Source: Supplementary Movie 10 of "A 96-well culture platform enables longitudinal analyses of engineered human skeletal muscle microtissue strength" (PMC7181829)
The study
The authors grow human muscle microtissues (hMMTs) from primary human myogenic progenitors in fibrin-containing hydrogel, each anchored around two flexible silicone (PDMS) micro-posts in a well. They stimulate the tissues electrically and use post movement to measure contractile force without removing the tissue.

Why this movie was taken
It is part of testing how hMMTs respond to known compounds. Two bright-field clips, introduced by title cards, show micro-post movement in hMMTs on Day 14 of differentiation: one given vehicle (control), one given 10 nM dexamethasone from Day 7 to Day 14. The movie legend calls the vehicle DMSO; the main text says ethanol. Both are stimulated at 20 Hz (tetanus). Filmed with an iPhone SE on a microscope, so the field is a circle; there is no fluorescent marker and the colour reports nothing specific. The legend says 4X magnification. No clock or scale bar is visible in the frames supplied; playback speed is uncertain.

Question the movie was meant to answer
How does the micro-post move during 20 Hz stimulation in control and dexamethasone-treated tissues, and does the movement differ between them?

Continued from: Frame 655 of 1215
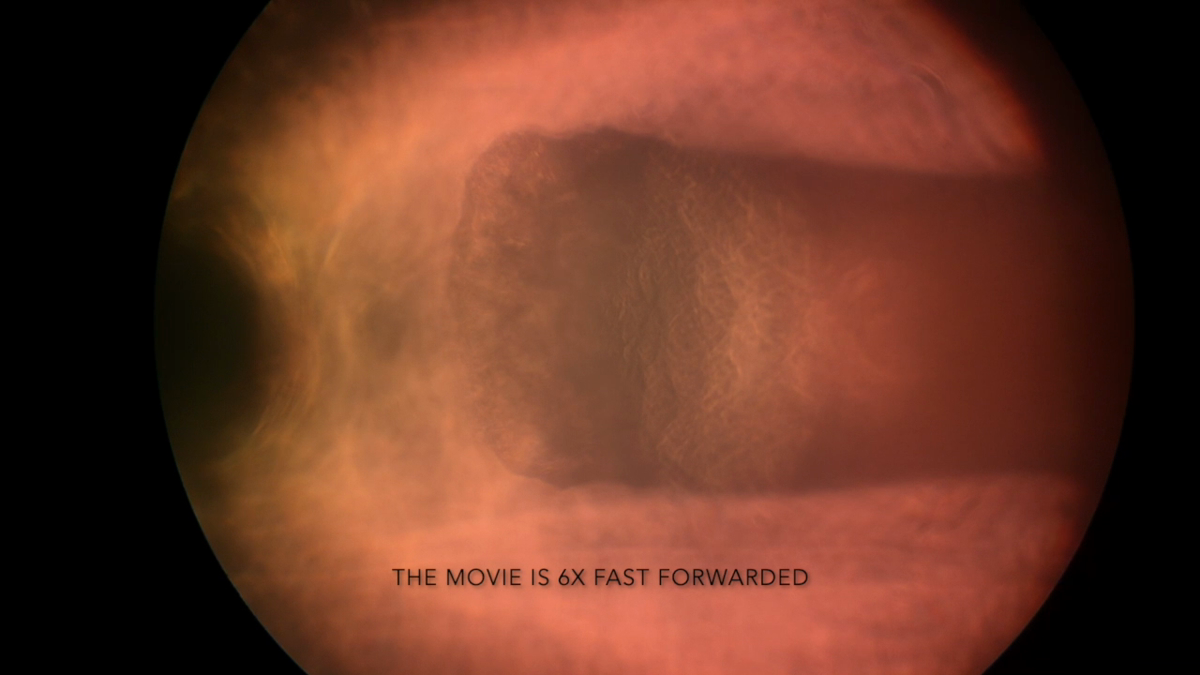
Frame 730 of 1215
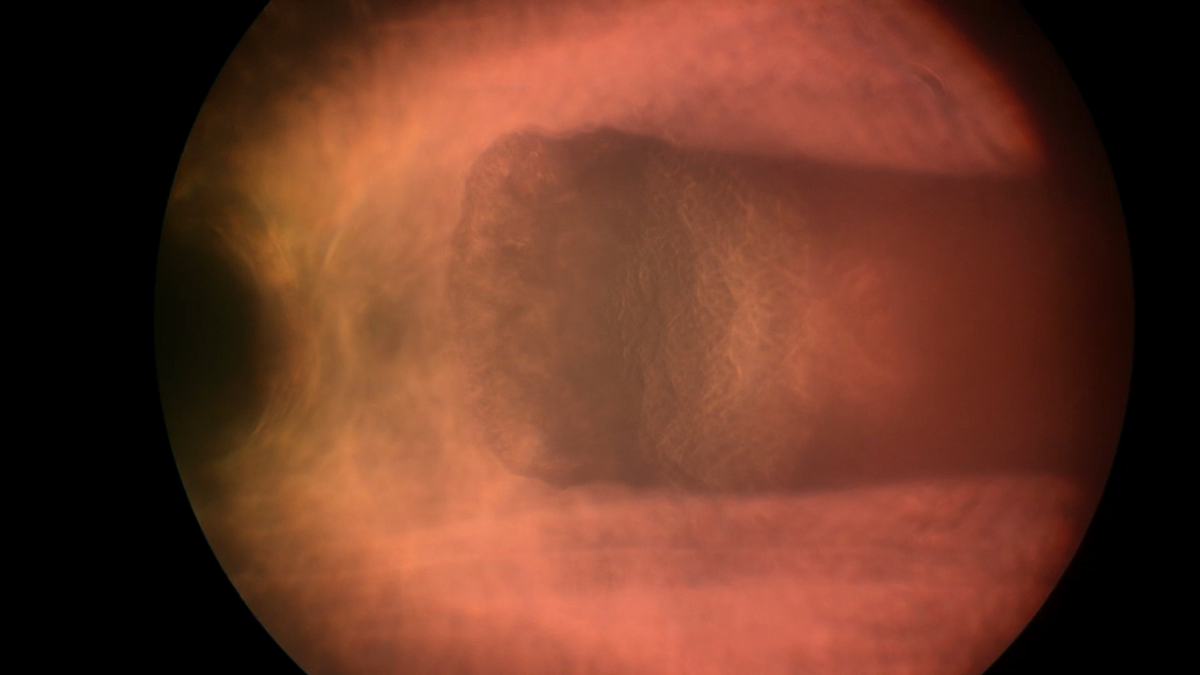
The vehicle-treated myotubes contract a fifth time and then relax. From about frame 670 to 691 the post is again carried away from the dark rounded area, held under a slowly rising pull, and released; it then recoils over the following frames and stays quiet to the end of the interval. The continuous hold shows one sustained contraction, as expected if calcium released by successive 20 Hz pulses sums, although individual pulses are not resolved.

This is the weakest bout of the series, with travel of about 3.7% of post width against 4.8% in the first. The train also seems shorter than those just before it, but at matched times after onset the pull is still about a fifth lower than in the first bout, so a modest decline across trains is real in this tissue. Fatigue, incomplete refilling of calcium stores or creep in the gel could each account for it.

Recoil is nearly but not fully complete, since the post ends offset from its original rest by close to a tenth of the first excursion. Most calcium is therefore probably cleared and the attachment has held, with a little residual tension or lasting stretch.

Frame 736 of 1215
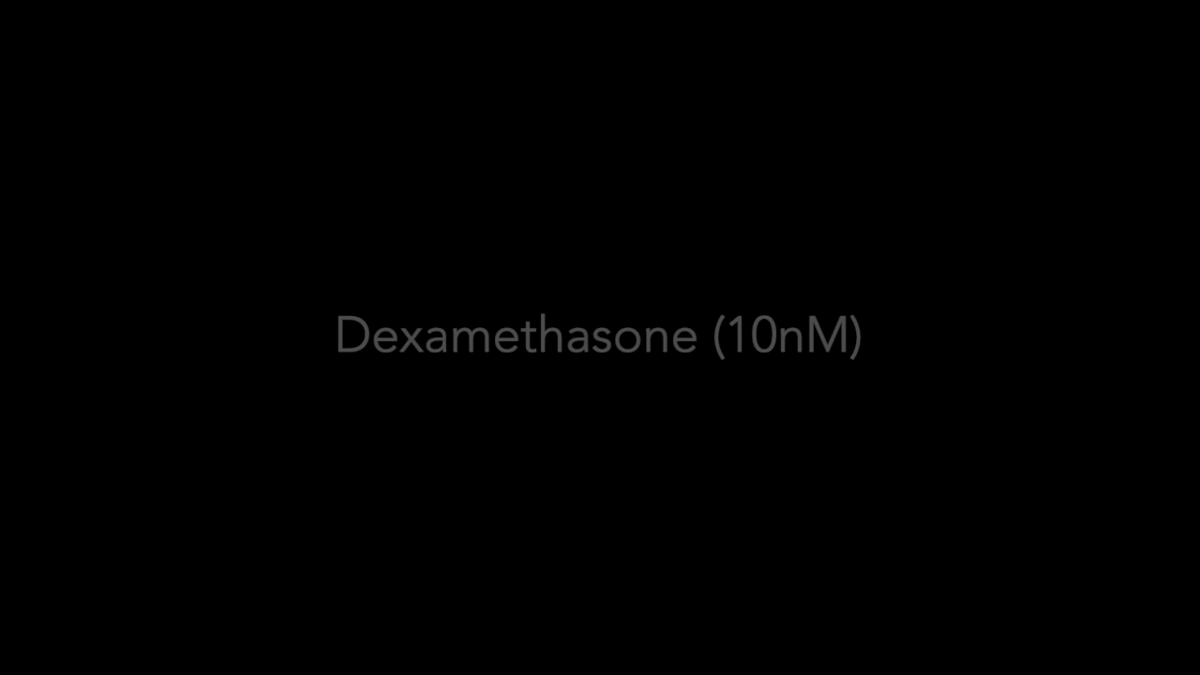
The vehicle-treated muscle leaves view while close to its resting position, and the tissue about to be tested is the one given 10 nM dexamethasone, named on a new card. No myotubes or post are visible yet, so the drug's effect remains unobserved.

In other cells, dexamethasone binds the glucocorticoid receptor with an affinity of a few nanomolar, so 10 nM is probably enough to occupy much of it. A week of exposure, starting on Day 7 when many myotubes had probably already fused, would act mainly on their growth, protein turnover and maturation rather than on the first fusion events. If atrophy dominates, loss of contractile protein should shrink post travel below the control's few percent of post width; if maturation or survival dominates, travel should match or exceed it. The next tissue is a separate one, so its own rest position must be found first.

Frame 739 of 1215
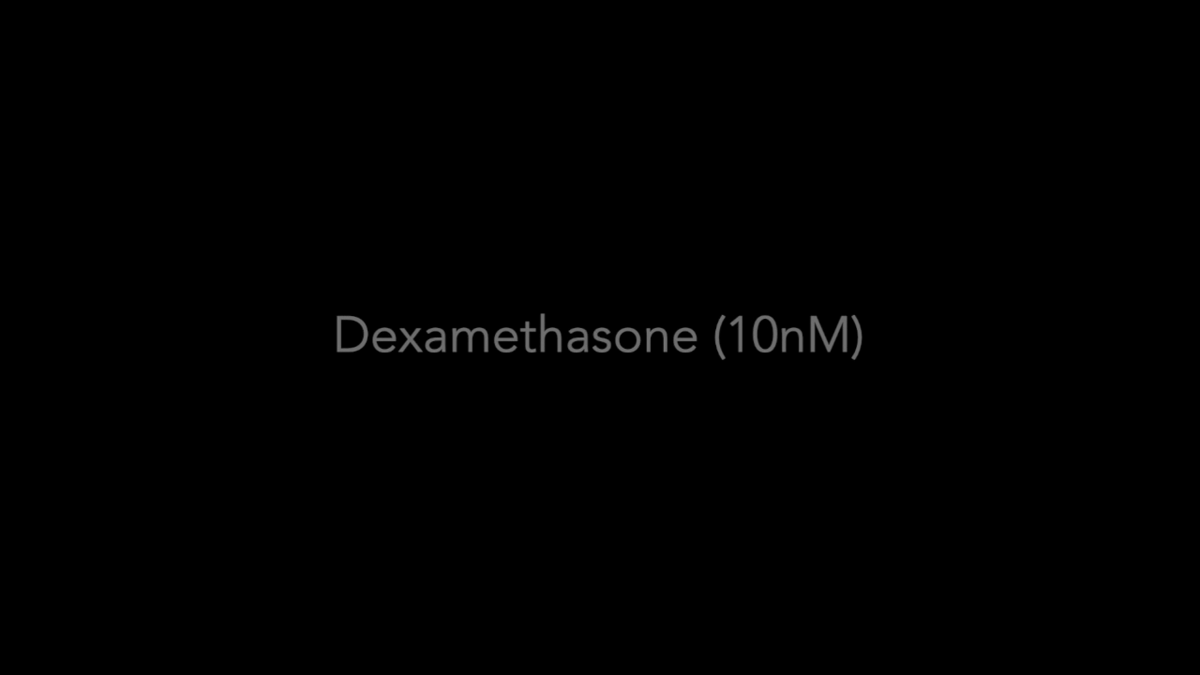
The dexamethasone-treated muscle is still out of view while its title card brightens, so its resting tension and tetanic pull remain unobserved, and the interval neither supports nor weakens either predicted direction of the drug's effect.

One further route to a difference is worth keeping in mind, because the drug may act on the scaffold as well as on the myotubes. In other cell types, glucocorticoids raise the plasminogen activator inhibitor PAI-1 and lower several matrix metalloproteinases, which slows fibrin and matrix breakdown. The fibrin part of this may matter little here, because a later study on the same platform kept 6-aminocaproic acid, which already blocks plasmin-driven fibrin breakdown, in the differentiation medium (PMC12882220). An effect on other matrix proteins remains possible and could change passive tension and how much shortening reaches the post. Altered post travel would therefore not by itself show that the myotubes' contractile machinery had changed.

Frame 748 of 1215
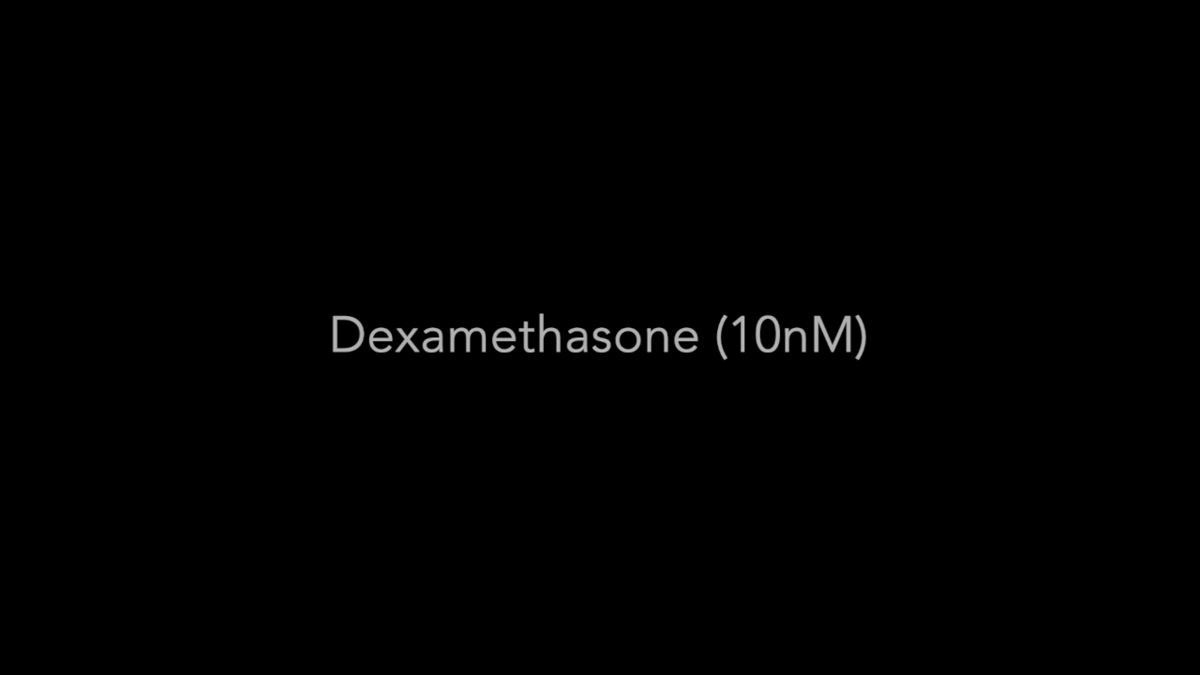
The dexamethasone-treated muscle has still not come into view: its title card only brightens over this interval, so its resting tension, tetanic pull and any difference from the vehicle-treated tissue remain unobserved.

How this tissue behaves across successive bouts will be worth comparing as well as how far it moves the post. In intact rat and human muscle, dexamethasone raises the content of Na⁺,K⁺-ATPase, the pump that restores ion gradients after action potentials and so helps fibres stay excitable during rapid stimulation. If these myotubes respond similarly, which is only a guess, they might hold tension better from one 20 Hz train to the next. The control gives something to compare against, because its post travel fell by about a fifth to a quarter over five bouts. A smaller fractional decline would fit better-preserved excitability, though gel creep or a weaker, less demanding contraction could give the same result.

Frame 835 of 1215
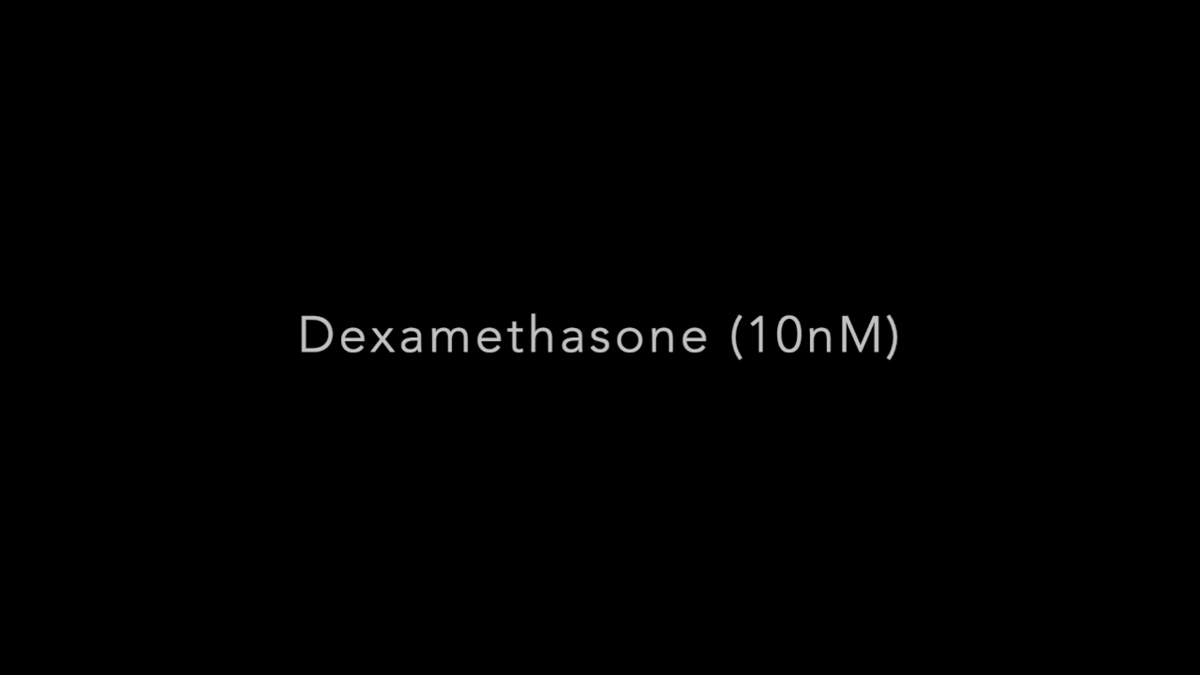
The dexamethasone-treated muscle is still out of view: its title card holds and only begins to fade at the end, so the myotubes' resting tension and response to 20 Hz pulses remain unobserved, and neither predicted direction of the drug's effect gains support.

The culture setting may itself influence that direction. In other muscle systems, glucocorticoids promote atrophy partly by weakening insulin and IGF-1 signalling through Akt, which frees FoxO factors to switch on MuRF1 and atrogin-1. A later study on the same platform differentiated its microtissues with 10 µg/mL insulin (PMC12882220). If the same medium was used here, Akt signalling could restrain that programme, so low-dose dexamethasone might cost these myotubes less contractile protein than it would in a fasting or ill animal. That is a guess, and post travel alone could not test it: similar or greater travel than in the control would argue against major weakness in this tissue, without showing which pathway was responsible.

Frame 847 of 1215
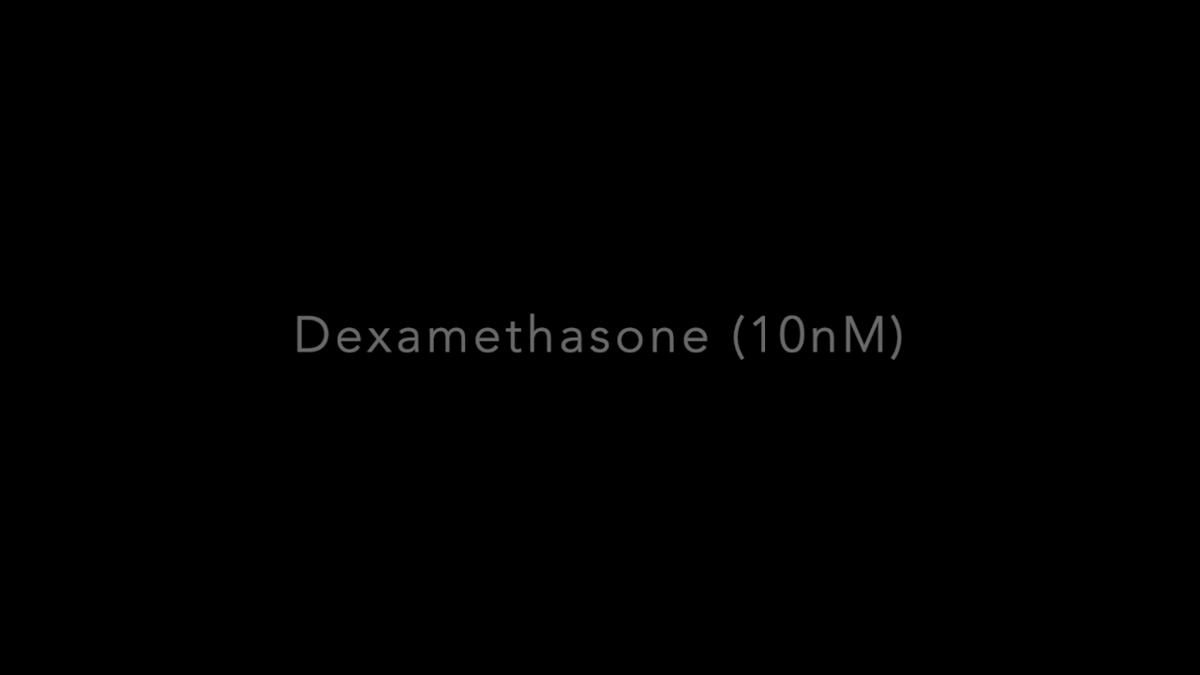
The dexamethasone-treated muscle has still not appeared: its title card only dims further, so its resting tension, tetanic pull and any difference from the vehicle-treated tissue remain unobserved.

The control sets how fine a drug effect this comparison could reveal. Its myotubes moved the post by about 4–5% of the post's width, and travel drifted down by about a fifth to a quarter over five bouts, so a drug effect of that size would be hard to separate from ordinary variation within one tissue. A several-fold difference in travel would be clear. Even then, peak travel would not separate myotube size from strength per unit of muscle: a thicker tissue could pull harder with unchanged sarcomeres, so tissue width and myotube size would be needed alongside force.

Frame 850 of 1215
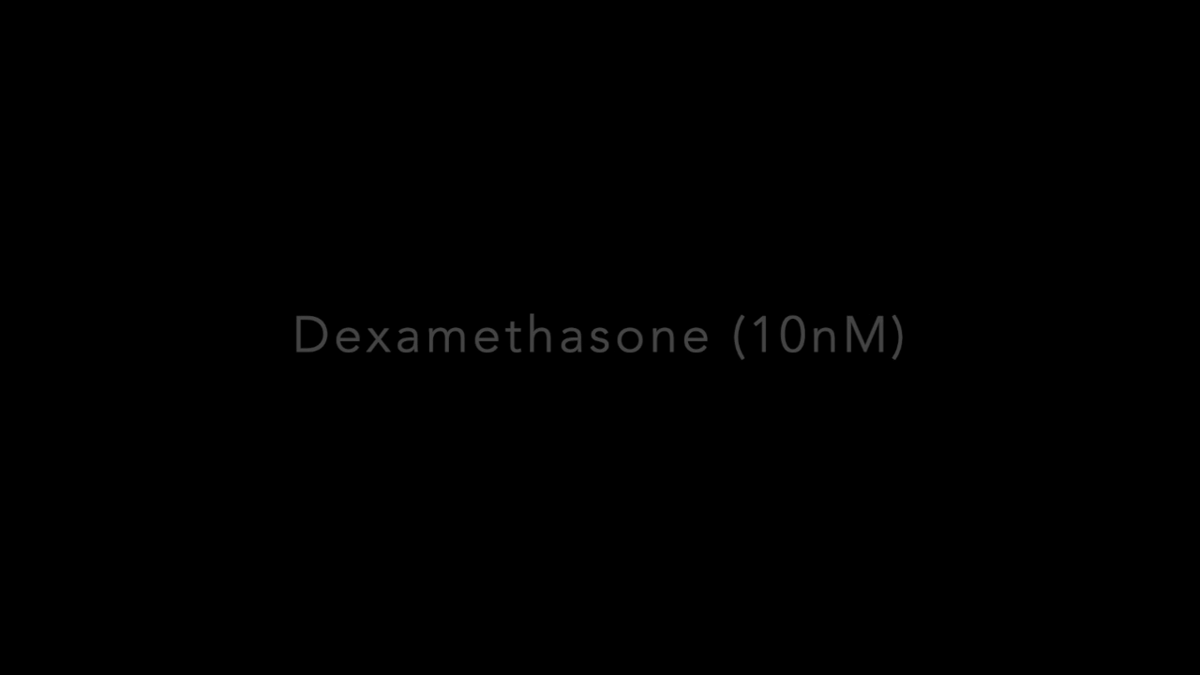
The dexamethasone-treated muscle is still out of view: its title card has only faded further, so its resting tension, response to 20 Hz pulses and any drug effect remain unobserved.

Evidence from another engineered muscle makes a gain in strength as reasonable to expect as a loss. In tissue-engineered rat muscle, dexamethasone at around 10 nM has been reported to improve myotube formation, sarcomere structure and force, with the benefit depending on when treatment began. In contrast, many cell-culture atrophy studies use micromolar doses. Here the drug was added at Day 7, probably after much of the fusion, so any benefit would more likely come from sarcomere assembly or myotube maintenance than from extra early fusion. How far those rat results carry over to these human myotubes is uncertain.

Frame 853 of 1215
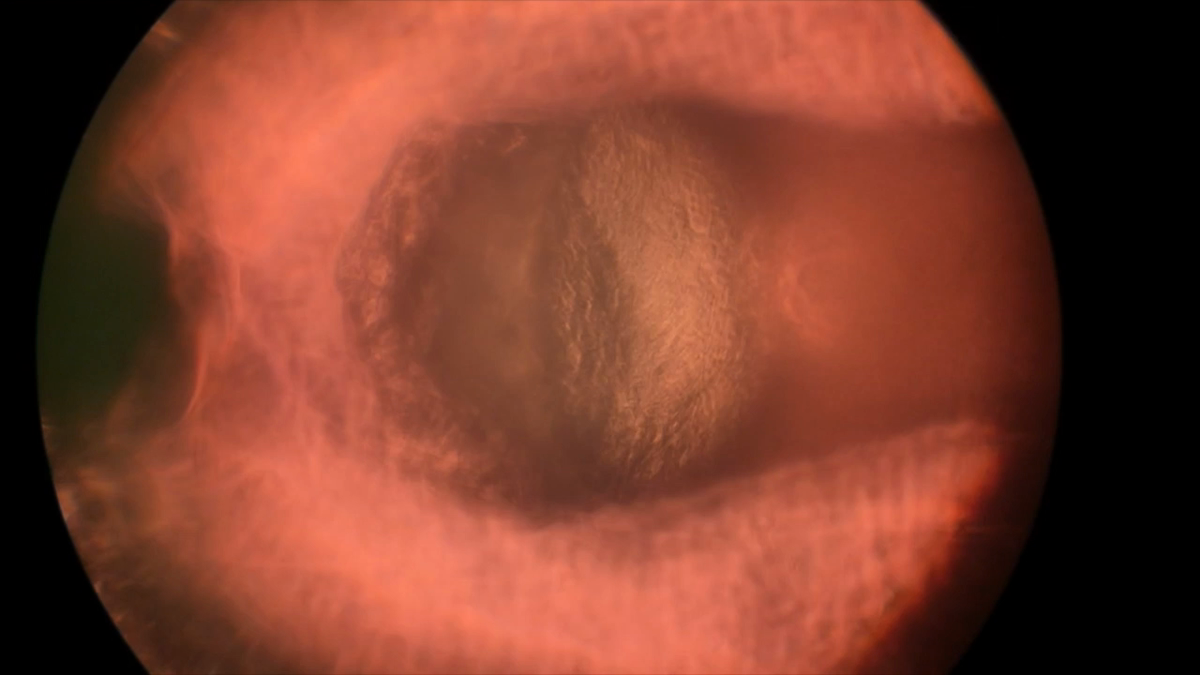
The dexamethasone-treated muscle is now in view, with the rough, rounded end of its post in focus and a dark band, probably the muscle or the muscle with the post shaft, leading away from it out of focus. If that band is muscle, a week at 10 nM has not destroyed or detached the tissue, but this says nothing yet about force. Fine fibres stretch beside the dark notch on the opposite side of the post, as in the control, where the matching fibres and the bright zones flanking the post stayed still while the post swung. They are therefore probably not part of the load path, and the coarse ripples in one bright zone, too large to be sarcomeres, may belong to the well floor.

The layout matches the control's, with the notch on the outer side. If both clips are oriented alike, contraction should carry this post away from the notch too, so travel in the two tissues can be compared along the same line.

With only the opening view of this clip, whether the tissue is resting or already contracting is unknown.

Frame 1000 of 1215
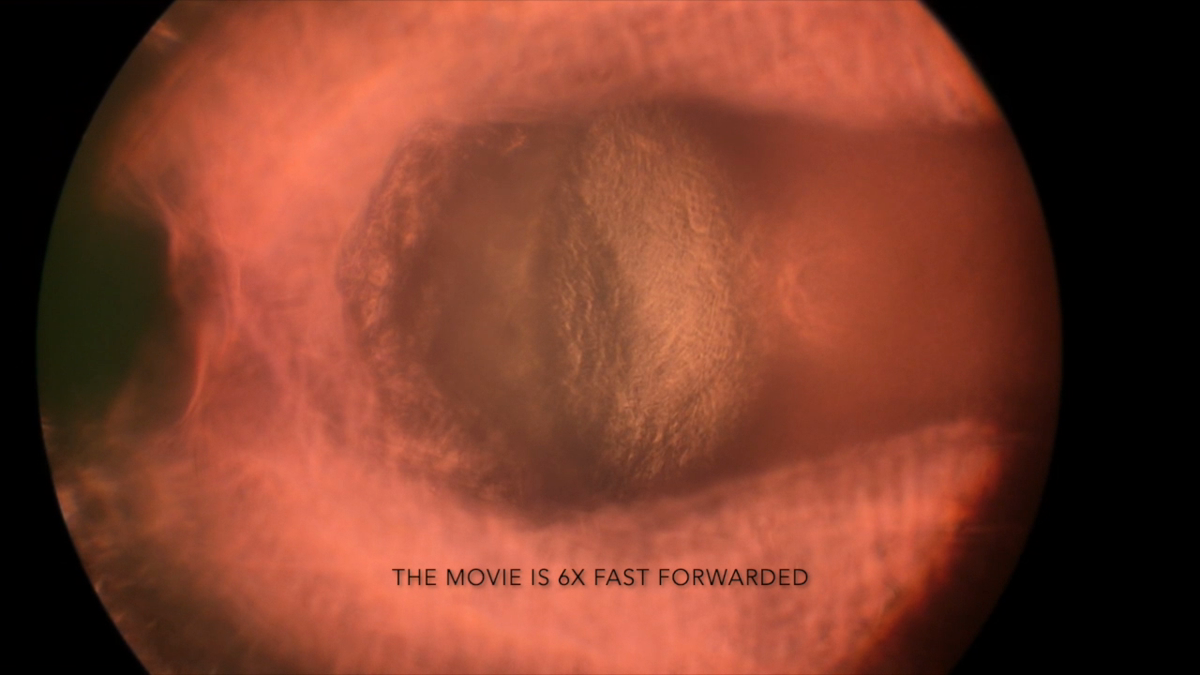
The dexamethasone-treated muscle does contract, but weakly: its post makes two small, sustained excursions away from the outer notch, each only about 1% of the post's width, against nearly 5% in the control's first bout. The post is still until about frame 892, is pulled and held until about 913, recoils, and is pulled again from about 952 to 976, ending the interval almost back at rest. The rim and the fibrous texture move together while the notch and its fibres stay fixed, so this is real post bending.

The shape of each bout resembles the control's, with an abrupt onset, a slow climb while the pull is held, and recoil. Excitation, calcium release and relaxation therefore still work in this tissue, and what differs is mainly size. Fewer or thinner myotubes, less contractile protein, smaller calcium release, fewer excited fibres or a stiffer matrix could each scale the pull down in this way, and so could a tissue seated lower on the post. Nothing here distinguishes them.

Half of the recoil takes about six frames and is nearly complete, at least as quick as in the control, which argues against a gross failure of calcium clearance. The still start also argues against strong spontaneous twitching.

